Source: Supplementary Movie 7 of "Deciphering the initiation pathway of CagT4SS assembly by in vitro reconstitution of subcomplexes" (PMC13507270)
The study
The authors purify recombinant Helicobacter pylori Cag proteins (CagX, CagY, CagM), parts of a type IV secretion system, and use high-speed atomic force microscopy (HS-AFM) and other methods to study how they behave alone and together. No cells are present.

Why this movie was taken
It is the wild-type CagM case, to be compared with two charge-mutant CagM versions filmed the same way. CagX (3.33 µM) was first immobilized on APTES-treated mica, giving a CagX ring; wild-type CagM (142 nM) was then added to the liquid. Single panel, label "CagX + CagM". There is no fluorescence: colour is surface height, from black (low) to white (high). The height scale at right changes between frames (top 6.6 nm in the first, 5.7 nm in the last), so brightness is not strictly comparable. Intermittent scanning (1 frame on, 5 off, 0.15 s/frame) reduces disturbance by the tip; horizontal streaks can come from line scanning. Printed clock 0.00 to 53.10 s; it is not stated how the clock treats pauses. Scale bar 15 nm.

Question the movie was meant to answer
What happens on and around the CagX ring over time with wild-type CagM in solution?

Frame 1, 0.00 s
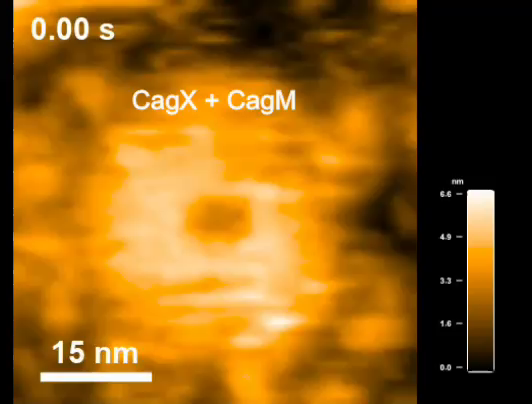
The object here is a ring of purified CagX on mica, bathed in wild-type CagM. In *H. pylori*, CagX (the VirB9 homologue) and CagM belong to the outer membrane core complex of the Cag type IV secretion system, the envelope-spanning machine that delivers the oncoprotein CagA into gastric cells. CagM has no counterpart in minimal type IV systems, and an organized outer membrane cap, the roughly 40 nm outer part of the complex, is lost without it (PMC11024343). With no membrane or other Cag proteins present, the experiment asks whether a CagX ring alone can recruit CagM, where CagM settles, and whether it stays. Comparison with the charge mutants should test whether electrostatic contacts drive this.

Protein already extends beyond a bare CagX ring. CagX rings filmed without CagM in the same study are only about 20 nm across, with an even wall. Here the inner wall, about 5 nm high, crests 6 to 7 nm from the centre of a cavity 6 to 9 nm wide, but on the broad flank high protein continues to about 15 nm, and lower protein reaches about 17 nm on most sides. It stops short beside the thin wall. Such outer protein could be early CagM, though loose CagX is possible. The cavity reads near 3 nm, so either protein partly fills it or the tip cannot reach the bottom. Lumps of about 2 to 4 nm on the mica could be either protein. Height alone cannot identify CagM.

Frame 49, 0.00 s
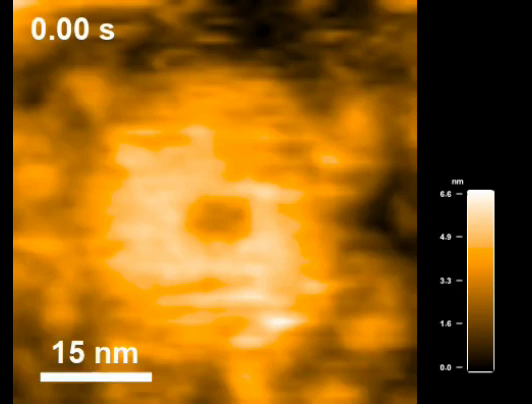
The CagX ring shows no change here because no experimental time has passed: the clock still reads 0.00 s and the same scan is being held. The steady wall and cavity therefore say nothing yet about how stable the ring is, or whether CagM binds and leaves.

With the caption gone, one more part of the starting state can be seen. Protein forms a lower shoulder along the side of the ring opposite the highest streaky spots. It stands about 4 to 4.5 nm high, against roughly 5 nm for the wall, and reaches some 7 nm outward before dropping to lower ground. It continues the protein outside the broad flank, so together they make an incomplete arc around the CagX ring, interrupted beside the thin wall. A bare CagX ring does not reach this far, which favours CagM already gathered there, although CagX spread on the mica or a blunt tip touching the wall could contribute. Since the arc is present at the start, it is the baseline, and only later growth or loss would suggest CagM exchange.

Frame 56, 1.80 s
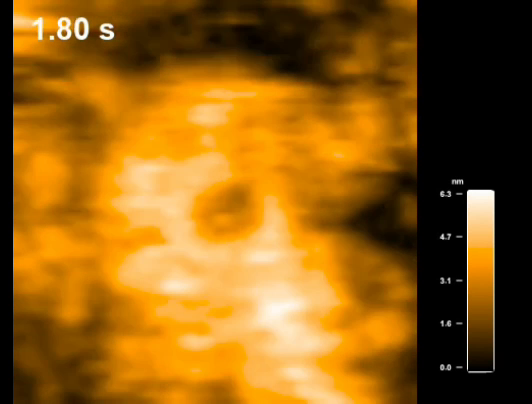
Protein is building up outside the CagX ring on one edge and disappearing from another. On the edge that carried the streaky high spots, the ring gains a patch about 5 to 6 nm high by 0.90 s, and by 1.80 s it reaches roughly 20 nm beyond the cavity, to the limit of the field. Because it spans many scan lines in two successive images, those spots now look more like mobile protein than noise. The small height-scale change cannot explain it. CagM arriving from solution and lodging against CagX is the likely source, but loose CagX sliding over the mica would look the same.

Beside the thin wall the opposite happens. Protein 12 to 16 nm from the cavity centre falls from about 3.8 to 2.6 nm by 0.90 s, close to the level of the surrounding mica, so the arc around CagX now has a clear gap there. Release of weakly held CagM would fit.

The CagX wall next to this gap dips to about 4 nm, the cavity becomes oblique, and the broad flank gains a notch, so the ring is flexible or only partly ordered. The opposite shoulder gains only a small raised patch. The 0.90 s steps equal six 0.15 s frames, so the clock apparently includes the pauses, and quick binding or release between scans would be missed.

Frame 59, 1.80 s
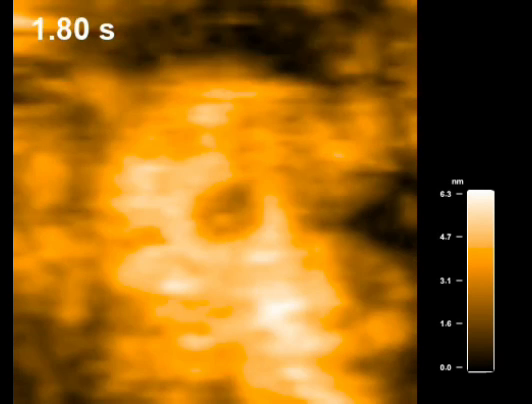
The CagX ring and the protein gathered against it show no change, because this is the same scan, held at 1.80 s. The persistence of the outer patch here therefore says nothing about how long that protein stays bound; the next scan has to test that.

The held scan does show that the cavity of the CagX ring is not evenly empty. Its floor is lowest, at roughly 2.5 nm, toward the thin, dipped part of the wall, while a small spot on the opposite side rises to about 3.7 nm. Protein may reach into the opening there, perhaps a flexible part of CagX or a CagM molecule, but a feature this small in one scan could also be noise from the tip entering a narrow hole. Only its return in later scans would support CagM, or a mobile CagX segment, occupying the cavity.

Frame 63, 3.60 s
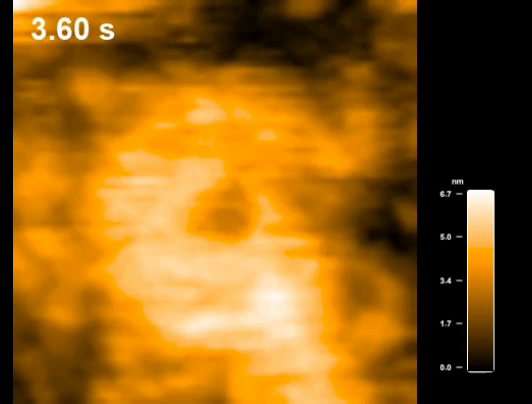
The protein outside the CagX ring stays put and consolidates instead of leaving. The patch is present at 2.70 s and again at 3.60 s, so material has remained there for at least three successive scans, although individual molecules could be swapping. Its far tip recedes at 2.70 s and returns by 3.60 s, while next to the ring the gaps and the notch in the broad flank fill, leaving a nearly continuous shelf about 5 to 6.5 nm high and some 13 nm deep. The height scale has risen slightly, so this filling is not a display effect. CagM accumulating around an initial contact, perhaps helped by CagM-CagM contacts, would fit, but rearranging CagX cannot be excluded.

The opposite shoulder nearly loses its raised patches and then regains small ones, suggesting weakly held or mobile protein. The cavity stays open, and its raised spot is not evident at 3.60 s, so stable occupation is not supported. The thin wall remains low.

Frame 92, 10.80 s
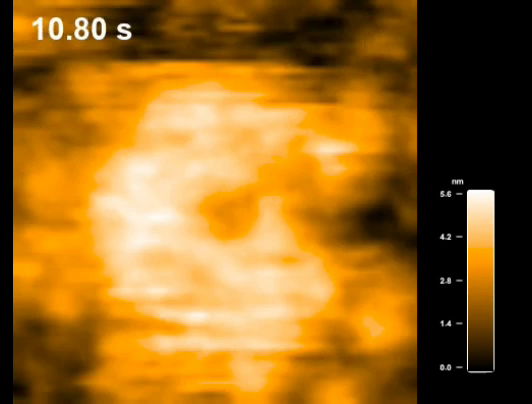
The outer protein is held loosely: over these 7 s the tallest accumulation beside the CagX ring leaves or flattens. Its peak, about 6.5 nm until 4.50 s, gives way by 6.30 s to a lower shelf with high protein farther out, near the limit of the field; by 10.80 s only a small remnant lies there and the shelf is about 4.5 to 5.5 nm high. Sliding over the mica or release into solution would fit, so the consolidation noted at 3.60 s was temporary.

The arc around the CagX ring stays open beside the thin wall. There, 12 to 16 nm from the cavity centre, the surface remains near 3 nm in every scan, only about half a nanometre above the mica, so no lasting protein has settled in that sector.

A small particle sits where the arc ends at this gap, about 16 to 17 nm from the cavity centre. It was already there at 0.00 s as a low bump, and from 4.50 s it stands out more, at 4.3 to 4.9 nm. CagM held at the arc's end is plausible, though loose CagX could look the same.

The opposite shoulder gains little real height, because the scale's maximum fell from 6.7 to 5.6 nm. The CagX ring keeps its broad flank and cavity, but a low gap of about 3.5 nm interrupts its wall, suggesting flexibility.

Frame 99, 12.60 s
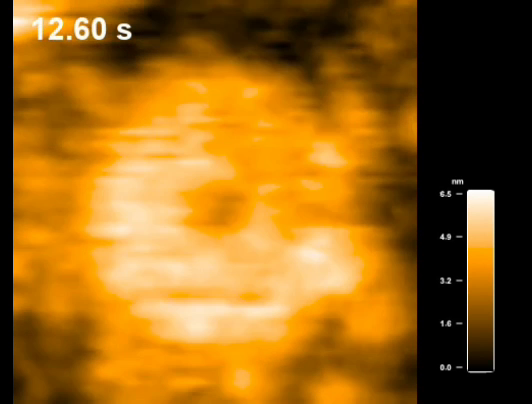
Protein closes the gap in the arc around the CagX ring, the largest rearrangement so far. Between 11.70 and 12.60 s the low ground outside the thin wall, 12 to 16 nm from the cavity centre, rises from about 3.1 to 4.3 nm on average while the mica gains only about 0.3 nm. Outer protein now surrounds the whole CagX ring, unevenly, in a disc some 38 nm across, close to the roughly 41 nm width of the native core complex (PMC6620104). Part of the fill is a lump about 8 nm wide and 6 nm high where the thin wall meets the shelf side. One border follows a scan line, which may mean protein arrived during the scan. The abrupt filling suggests CagM binding as a group, perhaps joining the arc's free ends through CagM-CagM contacts; CagM or CagX sliding across the mica is also possible, since a low mound nearby at 11.70 s is no longer distinct. One scan cannot show that closure lasts.

The shelf is again near 6 nm, so its earlier flattening was partly reversible, while the opposite shoulder drops from about 4.8 to 4.4 nm. The small particle persists through both new scans and is now embedded in the closed outer layer. The cavity stays open.

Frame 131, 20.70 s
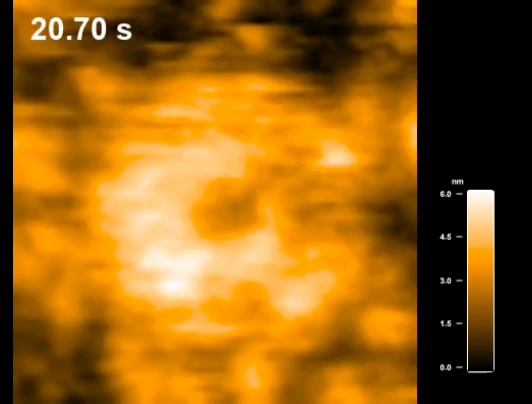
The closed layer of protein around the CagX ring holds for several seconds and then partly gives way beside the thin wall. That sector stays filled at 4.4 to 4.9 nm from 13.50 to 18.00 s, level with the rest of the outer protein, as the lump where the thin wall meets the shelf spreads along the thin wall; at 15.30–16.20 s high protein nearly encircles the cavity. By 18.90 s the sector has fallen to about 3.9 nm, and by 20.70 s to 3.3 nm, so it thins without quite returning to the open gap seen before 12.60 s. The lump, still about 6 nm high at 18.90 s, then sits some 5 nm farther toward the shelf side, and at 20.70 s it has sunk to about 4.5 to 5 nm. Scan drift is smaller than this shift, so the protein probably slid or hopped, although release and rebinding between scans would look the same. Weak, reversible CagM contacts would explain filling and loss.

The outer shelf also thins to a remnant, and a patch on the opposite shoulder appears in only one scan. The small particle, by contrast, has been at its place since the first scan. Mobile CagX remains possible. The CagX ring keeps its broad flank and open cavity throughout, so its core outlasts the protein coming and going around it.

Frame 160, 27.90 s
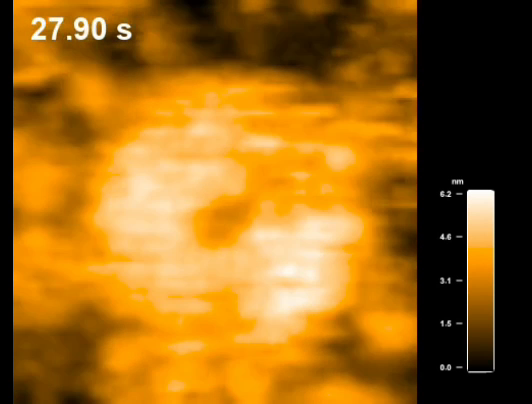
Protein refills the sector beside the thin wall, so the layer around the CagX ring closes a second time. The sector stands at only 3.6 to 3.9 nm until 23.40 s, then rises to about 4.5 nm at 24.30 s and remains near 4.2 to 4.6 nm through 27.90 s. A patch about 6 nm high forms its core, at much the same place that was occupied at 12.60–18.00 s and had emptied in between; by 27.90 s it is some 15 nm across. Return to the same place suggests a preferred binding site or a platform left by protein that stayed. The high peak where the broad flank meets the shelf spreads at 23.40 s and is gone by 25.20 s. Protein could have moved around the margin, but loss at one site and CagM arrival at the other would look the same, as would mobile CagX.

The small particle fades to a trace or blurs between 22.50 and 25.20 s, then is distinct again at the same place. It may be a site that is refilled, or one molecule that moves.

The CagX cavity looks almost slit-like at 25.20 s, but the slit runs along the scan lines in a streaky scan, so it may be partly scan noise. The cavity stays open and the low gap in the wall remains, so the ring holds together.

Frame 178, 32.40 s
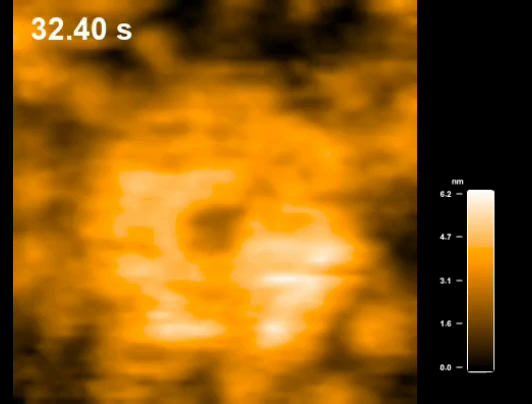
The patch beside the thin wall is now among the longer-held accumulations around the CagX ring, and it keeps the outer layer closed there. It appears in every scan to 32.40 s, about 8 s after it formed, with its peak still near 6 nm high, and the sector around it stays above 4 nm. From 28.80 s it extends into a tip toward the shelf side, so its protein rearranges while the site stays occupied. CagM-CagM contacts could stabilize such a cluster, though mobile CagX could too.

Other sites are less secure. The small particle beyond the thin wall recurs through 31.50 s, blurring at the end, and is hardly distinct at 32.40 s. The broad flank dips and breaks up at 28.80 s, refills to about 5 nm by 31.50 s, then drops again with the opposite shoulder. A lower height baseline could explain part of that last fall, since the cavity floor also reads lower, and straight borders along scan lines suggest change during scanning. Protein resting on the flank may therefore come and go, or CagX itself may flex. The cavity, slit-like earlier, is rounder and clearly open.

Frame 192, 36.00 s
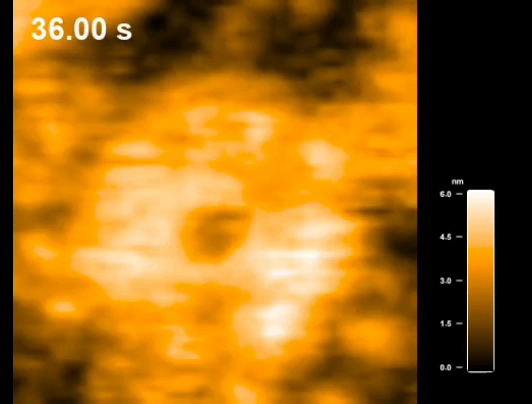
The best-retained sites around the CagX ring stay occupied. The small particle beyond the thin wall, hardly distinct at 32.40 s, is clear again in the same place by 33.30 s. It recurs in all four new scans, first irregular, then compact and nearly 5 nm high. A preferred docking site that CagM refills would fit, but so would one molecule flexing or changing orientation, or loose CagX.

The patch beside the thin wall has now lasted about 12 s, and with it the sector that was once a gap stays at 4.4 to 4.6 nm, as high as the rest of the outer protein. Its tip toward the shelf side remains near 6 nm high and becomes a more distinct lump by 36.00 s, suggesting internal rearrangement rather than loss. On the shelf itself, protein fills in up to 35.10 s and then mostly recedes.

The broad flank regains a continuous surface, and the wall between cavity and shelf closes again. The cavity floor also reads higher at 36.00 s, so the earlier drop was probably partly a baseline shift. The cavity stays open, with the low gap beside it.

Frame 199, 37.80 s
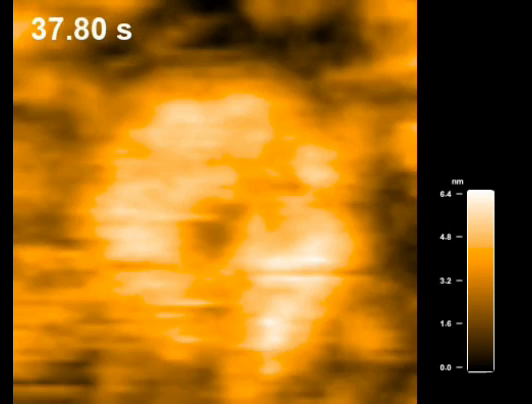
Protein gathers on the opposite shoulder of the CagX ring, in its clearest accumulation there so far. The shoulder's small raised spots are lost at 36.90 s, leaving it near 4 nm. By 37.80 s a continuous patch about 14 nm wide and 5 nm high covers it and merges with the broad flank. The scale change cannot account for this, and a shifted baseline explains only part, since the mica rises by about 0.3 nm while the shoulder gains about 0.9 nm. In the same scan the low ground outside the flank on the shelf side rises by more than 1 nm in streaks, so mobile protein, or a disturbed scan, reaches well beyond the ring. CagM arriving from solution or creeping in over the mica is plausible for the shoulder, but loose CagX or a flexing ring edge could look the same, and one scan cannot show that it stays.

The patch beside the thin wall has now lasted over 13 s and joins its tip into one ridge, still about 6 nm high. The small particle shrinks at 36.90 s and regains its size in place, fitting a preferred site. The CagX cavity turns oblique and shallower, then partly recovers, while the wall toward the shelf becomes low again, so its closure was temporary.

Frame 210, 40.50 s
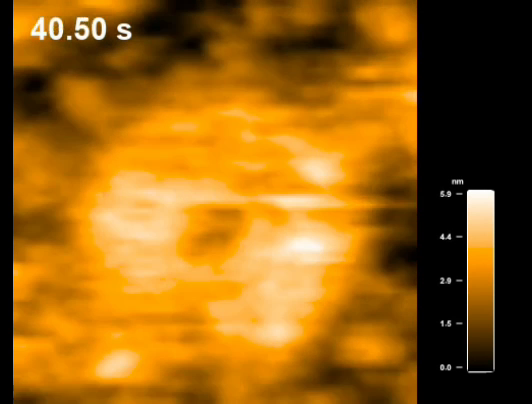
The protein that had gathered on the opposite shoulder of the CagX ring proves short-lived. It shrinks at 38.70 s, spreads into a broad arc at 39.60 s and is almost gone by 40.50 s, leaving the shoulder near 3.7 to 4 nm. About half of the 1.2 nm fall is a lower baseline, since the mica drops by about 0.6 nm, but the rest is real. CagM holding on weakly for about 2 s and then leaving would fit, as would sliding CagX.

The patch beside the thin wall has now lasted about 16 s, but by 40.50 s most of it has sunk to about 5 nm around one remaining high spot, so the cluster is thinning or flattening. The sector it fills is still about 4.6 nm high, so the layer around CagX stays closed. The small particle recurs in place, less distinct at 39.60 s and about 5 nm high again by 40.50 s. A new particle of similar height grows on the raised, streaky ground beyond the shelf, about 24 nm from the cavity centre. That is outside the outer layer, so it is probably CagM or CagX adsorbed to the mica, not docked on the ring. The CagX cavity, shallow at 38.70 s, reopens within a more continuous wall.

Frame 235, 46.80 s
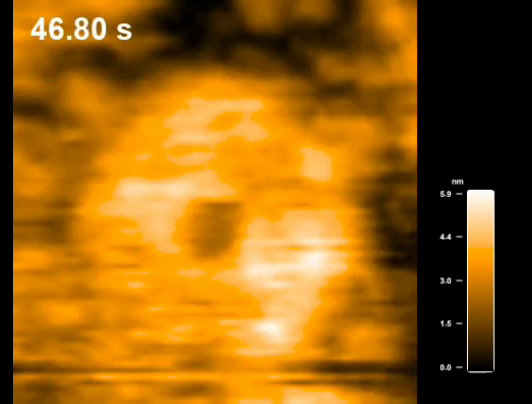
Protein keeps exchanging around the CagX ring, while the cluster beside the thin wall recovers and remains the longest-held deposit. That patch has lasted about 22 s. It rebuilds to 5.5–6 nm by 42.30–44.10 s, and its tip toward the shelf side swells into a lump that still stands at 46.80 s, so the sinking at 40.50 s was temporary. CagM joining an established cluster would explain this, as would mobile CagX. The sector beside the thin wall stays between 4.2 and 4.8 nm, so the outer layer does not reopen.

Exchange elsewhere is smaller than it looks. The opposite shoulder stays near 4.1 to 4.3 nm on average from 42.30 to 44.10 s; its apparent loss and return largely follow the height scale (5.7, 6.2, 5.7 nm). Only where it meets the broad flank does the surface really fall by about 0.5 nm and recover. By 46.80 s the flank has lost about 0.5 nm, most clearly toward the shelf.

The particle on the mica beyond the shelf fades within about 3 s, whereas the one beyond the thin wall sometimes merges with neighbouring protein, then reappears compact in place. The cavity stays open throughout, with no lasting sign of CagM filling it.

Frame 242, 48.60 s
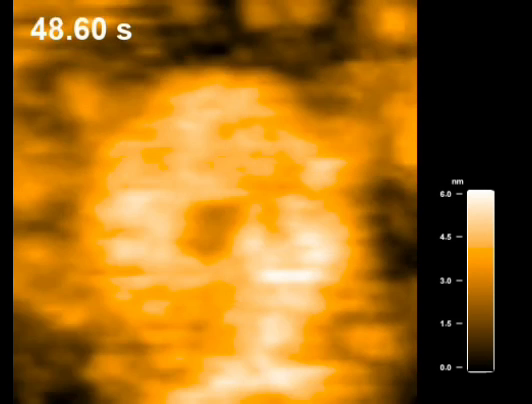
Protein thickens over most of the layer around the CagX ring at once. By 48.60 s the flank and the opposite shoulder share a nearly continuous surface about 4.5 to 5 nm high, and the part of the ring and outer layer above 4.5 nm has doubled since 46.80 s, back to its extent at 44.10 s. The height scale has barely changed and the mica does not rise, so a baseline shift is unlikely. CagM refilling many weak sites would fit, as would mobile CagX or a rearranging ring edge.

The cluster beside the thin wall, now about 24 s old, persists but changes form. It becomes a crescent at 47.70 s, then links through its tip lump to protein returning at the shelf's outer limit. CagM-CagM contacts could build such a bridge, although coverage there has been temporary before.

The ground outside the flank on the shelf side returns to about 1 nm, the level it had before it rose at 37.80 s, so the mobile protein spread there has left the mica or been drawn in. The small particle remains in place, and the CagX cavity is shallower, near 3 nm, but open.

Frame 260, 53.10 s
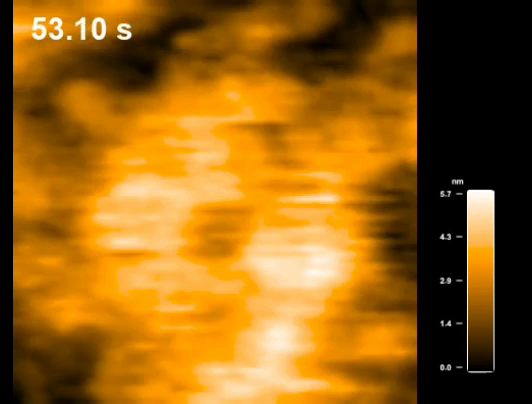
The layer of protein around the CagX ring remains closed to the end of the movie, although what lies on it keeps changing. The sector beside the thin wall, once a gap near 3 nm, still stands at about 4.1 to 4.6 nm, and the cluster in it is retained about 29 s after it formed. The flank and opposite shoulder hold their height to 50.40 s, dip at 51.30 s and refill; at 52.20 s a spot near 5.6 nm stands where they meet and is gone by 53.10 s. The lower shoulder at 53.10 s is mostly a baseline shift, since the mica reads about 0.6 nm lower too.

The cluster's bridge to the outer shelf breaks: at 50.40 s the protein draws in closer to the ring, and by 51.30 s the link has reformed. A few firmer contacts, perhaps reinforced by CagM-CagM binding, amid weak, exchanging ones would explain this, though mobile CagX remains possible.

The small particle's site becomes streaky at 53.10 s, so its final occupancy is uncertain. The cavity stays open, its blurred edges partly reflecting a noisier scan. The CagX ring thus ends surrounded by an outer layer about 38 nm across that is complete in outline but uneven and still exchanging, with no countable CagM subunits.

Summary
CagX and CagM belong to the outer membrane core complex of the *H. pylori* Cag type IV secretion system. Here, without membrane or other Cag proteins, a CagX ring keeps an open central cavity for 53.10 s while protein around it completes an outer layer. The inner wall crests 6 to 7 nm from the cavity centre, like a bare CagX ring (about 20 nm across). Outer protein reaches about 19 nm, giving a disc some 38 nm across, near the 41 nm of the native core complex (PMC6620104).

At the start this outer protein is an incomplete arc. Beside the thin wall it is lost by 0.90 s and stays low, near 3 nm, until 11.70 s. At 12.60 s the gap fills to over 4 nm, holds to 18.00 s, thins to 3.3 nm by 20.70 s, refills at 24.30 s and then stays closed, carrying a cluster up to about 6 nm high. Elsewhere protein comes and goes: an outer shelf builds by 1.80–3.60 s and thins by 10.80 s, and the opposite shoulder fills at 37.80 s and empties by 40.50 s. CagM sampling many weak sites and some firmer ones would explain this, but mobile CagX could contribute.

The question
The movie largely answers it. With wild-type CagM in solution, protein gathers around the outside of the CagX ring, leaves the cavity open, and turns an incomplete arc into a closed but uneven outer layer. The key moments are the gap at 10.80 s, its closure at 12.60 s, partial loss at 20.70 s and lasting refilling from 24.30 s (clear at 27.90 s) to 53.10 s. The layer still exchanges protein and shows no countable subunits.

Height cannot prove that the added protein is CagM, but its reach beyond a bare CagX ring makes CagM likely. In the two charge-mutant movies the same outer zone stands lower: about half to two thirds of the ring wall's height above the mica, against about 0.9 to 1.0 here. This fits charge-dependent binding, but compares one ring each. A CagX-only ring scanned identically would show how much change is CagX's own.

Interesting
1. The gap fills within one 0.90 s step, and the longest-held cluster then sits in it. CagM might join the arc's free ends cooperatively, or a pre-formed oligomer or loose protein might slide in. High confidence in the filling, low in the mechanism. Test: film many rings, measure gap-closing times at several CagM concentrations, and compare mutants defective in CagM-CagM contacts.

2. The small particle, 15 to 17 nm from the cavity centre, is at its place from the first scan, beside the gap that later fills. It could be a refilled docking site, one flexible molecule at the arc's end, or adsorbed protein. Its position is fairly certain; its identity is not. Test: tag CagM, vary its concentration, then wash it out.

3. The cavity stays open while the outside fills. CagM may bind only the outer face of CagX; the one slit-like cavity, at 25.20 s, runs along the scan lines and may be noise. Confidence is moderate for openness and low for exclusion, because the tip may not reach the bottom. Test: locate CagM on CagX by cryo-EM and compare cavities with CagX alone.

